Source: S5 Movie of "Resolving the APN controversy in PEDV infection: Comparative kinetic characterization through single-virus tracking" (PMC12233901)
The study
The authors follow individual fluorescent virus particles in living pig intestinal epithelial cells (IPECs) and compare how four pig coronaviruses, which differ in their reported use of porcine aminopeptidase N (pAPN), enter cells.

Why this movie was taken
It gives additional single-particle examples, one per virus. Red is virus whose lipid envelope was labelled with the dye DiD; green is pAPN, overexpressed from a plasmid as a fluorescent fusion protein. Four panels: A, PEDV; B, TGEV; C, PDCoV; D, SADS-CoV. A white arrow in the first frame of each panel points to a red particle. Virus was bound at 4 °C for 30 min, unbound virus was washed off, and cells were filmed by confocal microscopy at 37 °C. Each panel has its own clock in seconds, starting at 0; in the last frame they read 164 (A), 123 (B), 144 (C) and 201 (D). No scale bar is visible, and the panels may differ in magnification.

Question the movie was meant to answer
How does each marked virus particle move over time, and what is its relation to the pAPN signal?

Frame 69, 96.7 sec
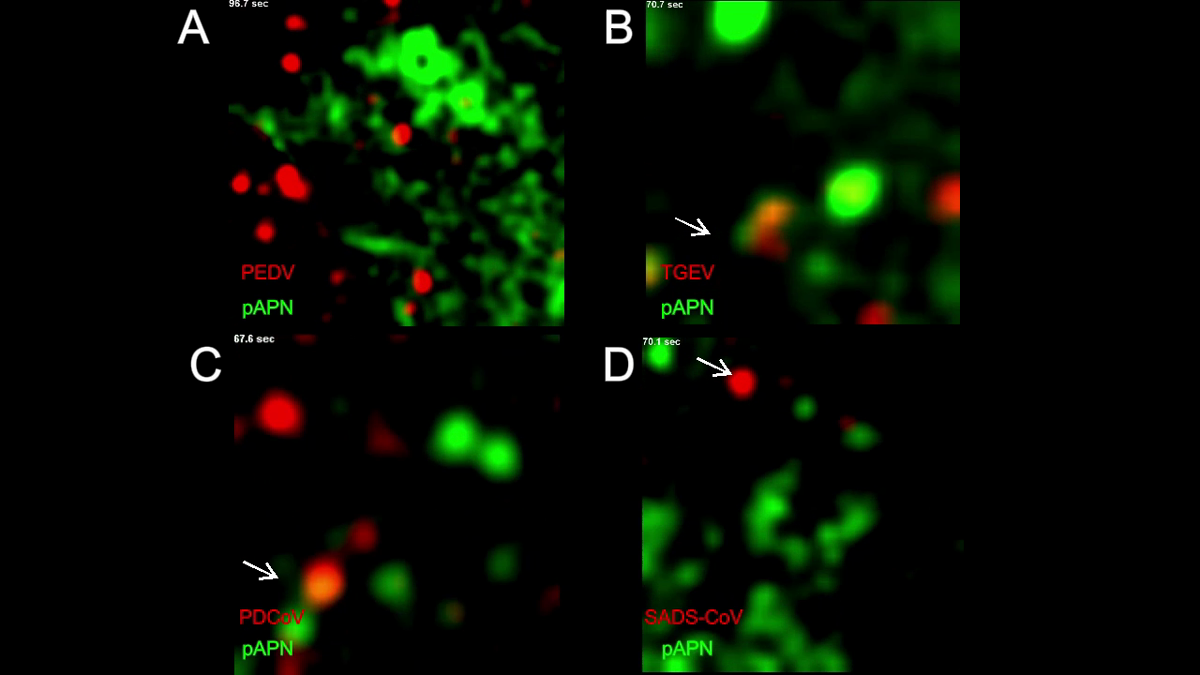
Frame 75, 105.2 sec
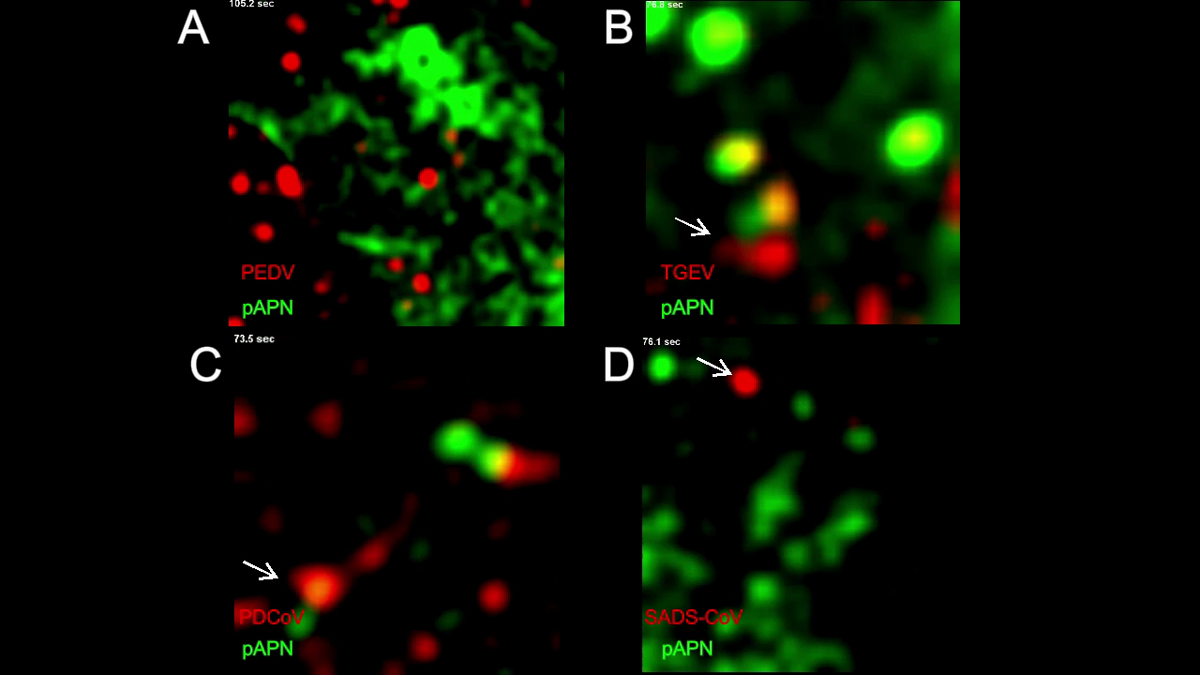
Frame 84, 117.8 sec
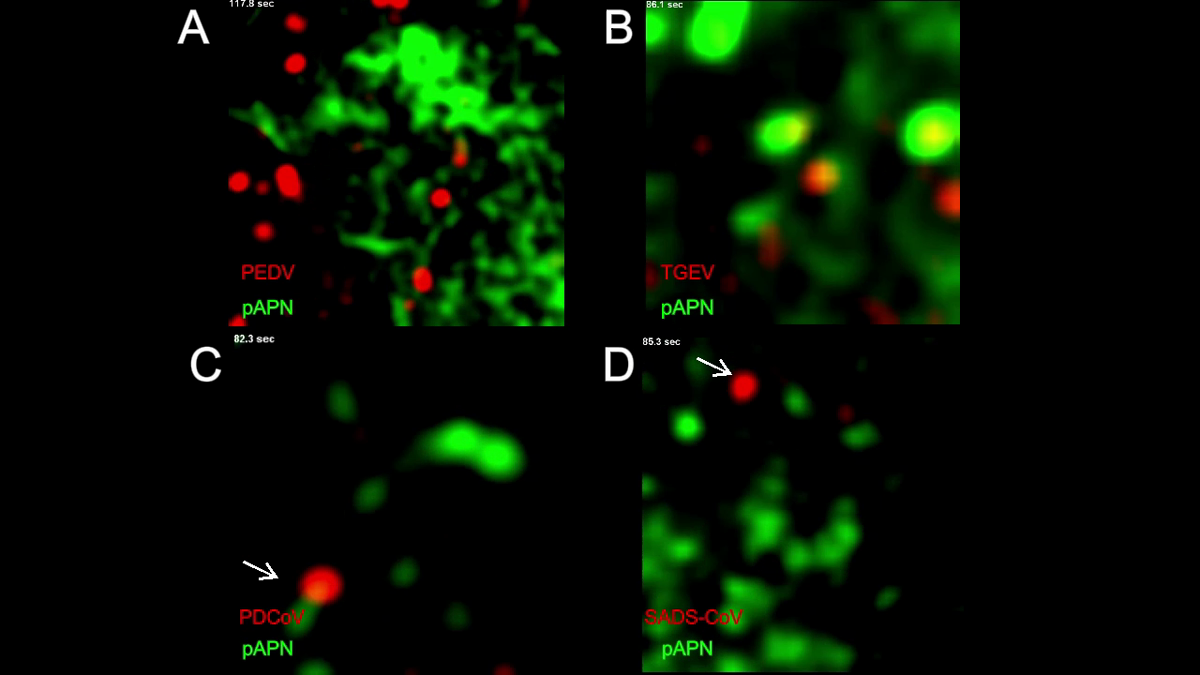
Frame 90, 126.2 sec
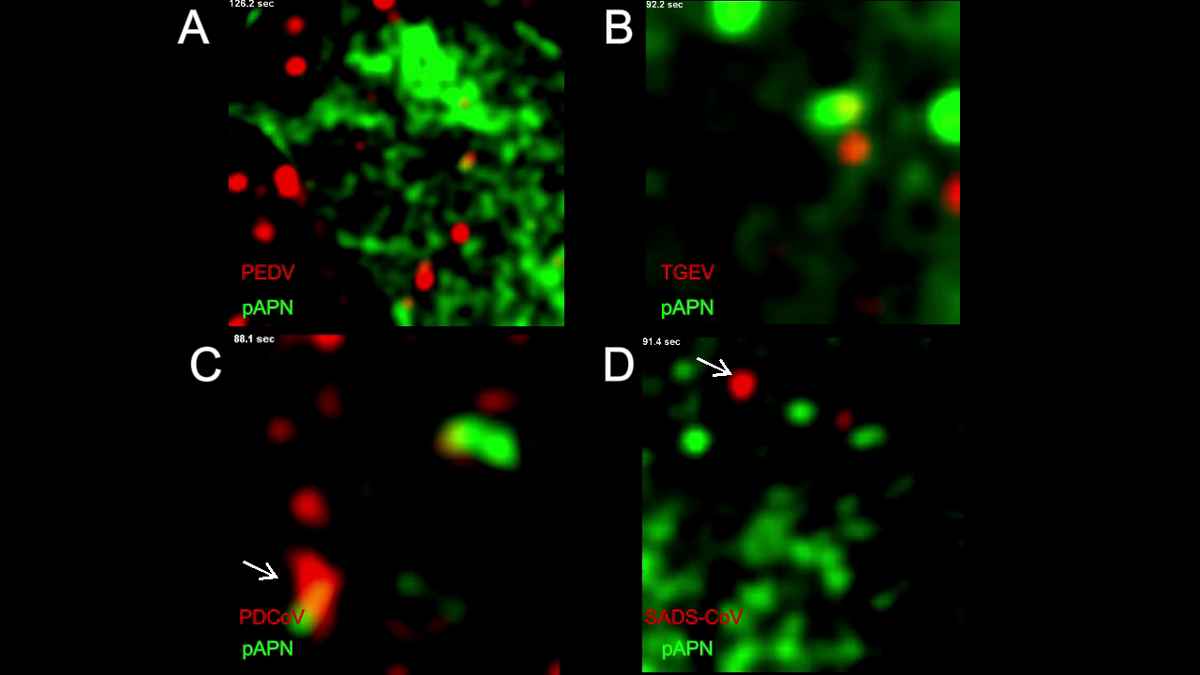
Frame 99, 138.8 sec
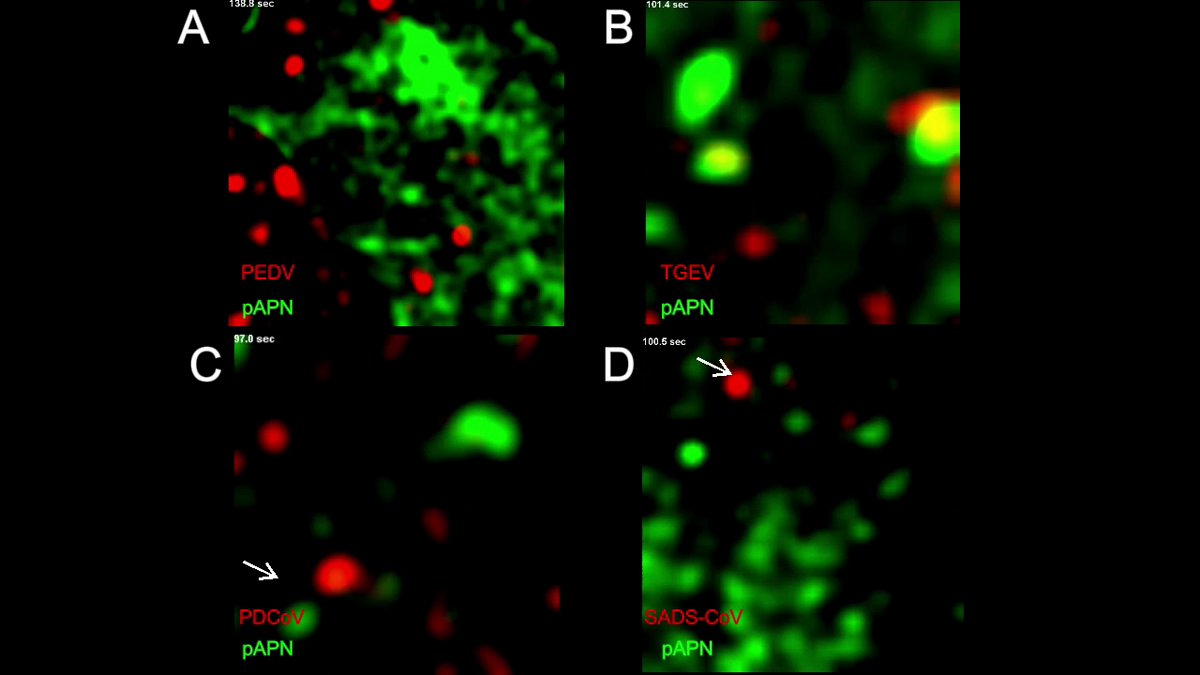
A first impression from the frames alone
TGEV virion pulls off a pAPN patch that first stretches and then separates, resembling tether scission. Frames: the double-positive virion sits on one end of a pAPN crescent at about 77 s. The pAPN is drawn out behind it at about 80 s. By 86 s the virion has moved off, keeping some pAPN, while the rest stays at the old site. Inference: one pAPN-containing membrane may be elongated and cut, with part of the receptor leaving with the virus, rather than two independent bodies drifting apart. This could be a vesicle leaving a surface patch or a carrier splitting from an endosome. If real, it would time the switch from confinement to transport. The 3-s sampling and a second pAPN-poor DiD signal at the same place leave the sequence ambiguous.

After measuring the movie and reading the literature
Virus leaves one receptor patch while carrying some
In one pig coronavirus (TGEV) particle, a two-lobed patch of its receptor separates into a part that stays with the virus and a part left behind as the virus starts to run, but the movie is too slow and blurred to tell the cutting of one membrane from two neighbouring bodies parting.

Tests that would decide the mechanism (dynamin or coat label, inhibitor, surface-quenchable dye, fast 3D imaging) are absent here, and the one available test, conservation of pAPN across the split, was uninformative because local green varies about twofold between images.

The question is whether a TGEV virion, leaving its binding site, draws out a patch of its receptor pAPN and cuts it in two. The description holds for this 1 virion. The panel refreshes every third file frame, so the event is four images about 3 s apart. At 77 and 80 s the green beside the virion is elongated; at 83 s it has two maxima; at 86 s these are about 2.2 um apart with near-background signal between. The virion has jumped 1.07 um and still has pAPN, while the other lobe stays and fades over two or three images.

The mechanism does not follow. The same object was elongated at about 58 s and resolved into two maxima at about 71 s, then shortened to 18 px before lengthening to 29 px. Two near point-sized bodies fit better than one ellipse in 9 of 10 frames, but that model has more parameters and the gains are mostly small.

Appearance is weak evidence. In the PDCoV panel two pAPN puncta, separate at first, merge and resolve several times. In S4A a pAPN bridge between virion and patch comes and goes. By eye, 7 of 9 marked virions in this and three other movies move away from a pAPN body, but a clear stretch-then-split was found in 0 of 3 other movies; S4B is nearest.

I favour two apposed bodies parting (about 55%). Fission of one compartment remains possible (about 25%): lengthening was orderly over the last intervals and both products kept pAPN. Surface vesicle scission specifically is less likely.

The paper plots this particle in S7F-J, with a pAPN drop near 80 s and a speed peak near 89 s; my displayed signal drops less and my speed peak is lower, which I cannot explain. I found no mention of stretching, remnant or scission in the passages read. The nearest opened result is endosomal tubule fission preceding endosome movement (PMC3091875); a viral, receptor-labelled example would be the only new part.

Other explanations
(a) One pAPN-containing endosome or surface patch drawn out and cut, about 25%. For: lengthening 17.7, 20.4, 23.3, 28.7 px over frames 72-81, then separation; remnant lobe at (114,196) at 81 and (106,200) at 84, the direction of a recoil, but about 9 px (0.2 um) in one frame. Against: similar elongation at 69 reversed; no conserved total; no neck resolved; no marker.
(b) Scission of an endocytic vesicle at the plasma membrane specifically, under 10% (subset of a). Against: fitted lobes 0.5-0.9 um apart before the split, longer than a usual endocytic neck (established knowledge); no inside/outside test.
(c) Focus change, local flicker or colour lag, about 15%. For: green in the local box 229, 223, 117, 243, 110 at frames 75-87; of 61 mid-bright pAPN puncta, 15% fell below half by the next image and 22% had more than doubled; green lies about 12 px from red at 84. Against: a 2.2 um gap is far larger than that offset. Acquisition order is not established.
(d) The second DiD body owns the remnant, about 5%. At frames 78 and 84 it lies 30-40 px from the remnant (estimated from a check images).

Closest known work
Nearest opened: PMC3091875 (passages). Fission of recycling tubules from early endosomes precedes, and is needed for, endosome movement (HeLa, EGF/transferrin, dynasore). Same kind: receptor membrane leaves, cargo compartment moves. Differs: no virus, and it was tested with an inhibitor. Left as new: only a viral, receptor-labelled example, if fission is real.
PMC12233901 (source, opened): same particle, binding-to-moving switch and pAPN loss plotted; no stretching or remnant described. PMC8092227 (passages): PEDV single-virus tracking with clathrin and caveolae; passages found do not report receptor partition. PMC11359012, PMC2790617, PMC2592694, PMC3323523: titles and openings only, not opened.

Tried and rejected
The first tracker lost the virion at frame 84; later positions come from a check, and identity near the panel edge around frames 99-105 is uncertain and unused. The frame-84 two-Gaussian fit has R2 0.33 because other objects fall in its window; peak values are used instead. Total-pAPN conservation: attempted, untestable. Chance one-frame punctum as the remnant: not favoured, since it lies where the patch was and fades over 2-3 images. The panel C pair detector misses the early separated state; that is from images (a check and supplied sheets). The fitted reference punctum at frame 15 was mis-placed (28.9 x 7.4 px) and is unused.

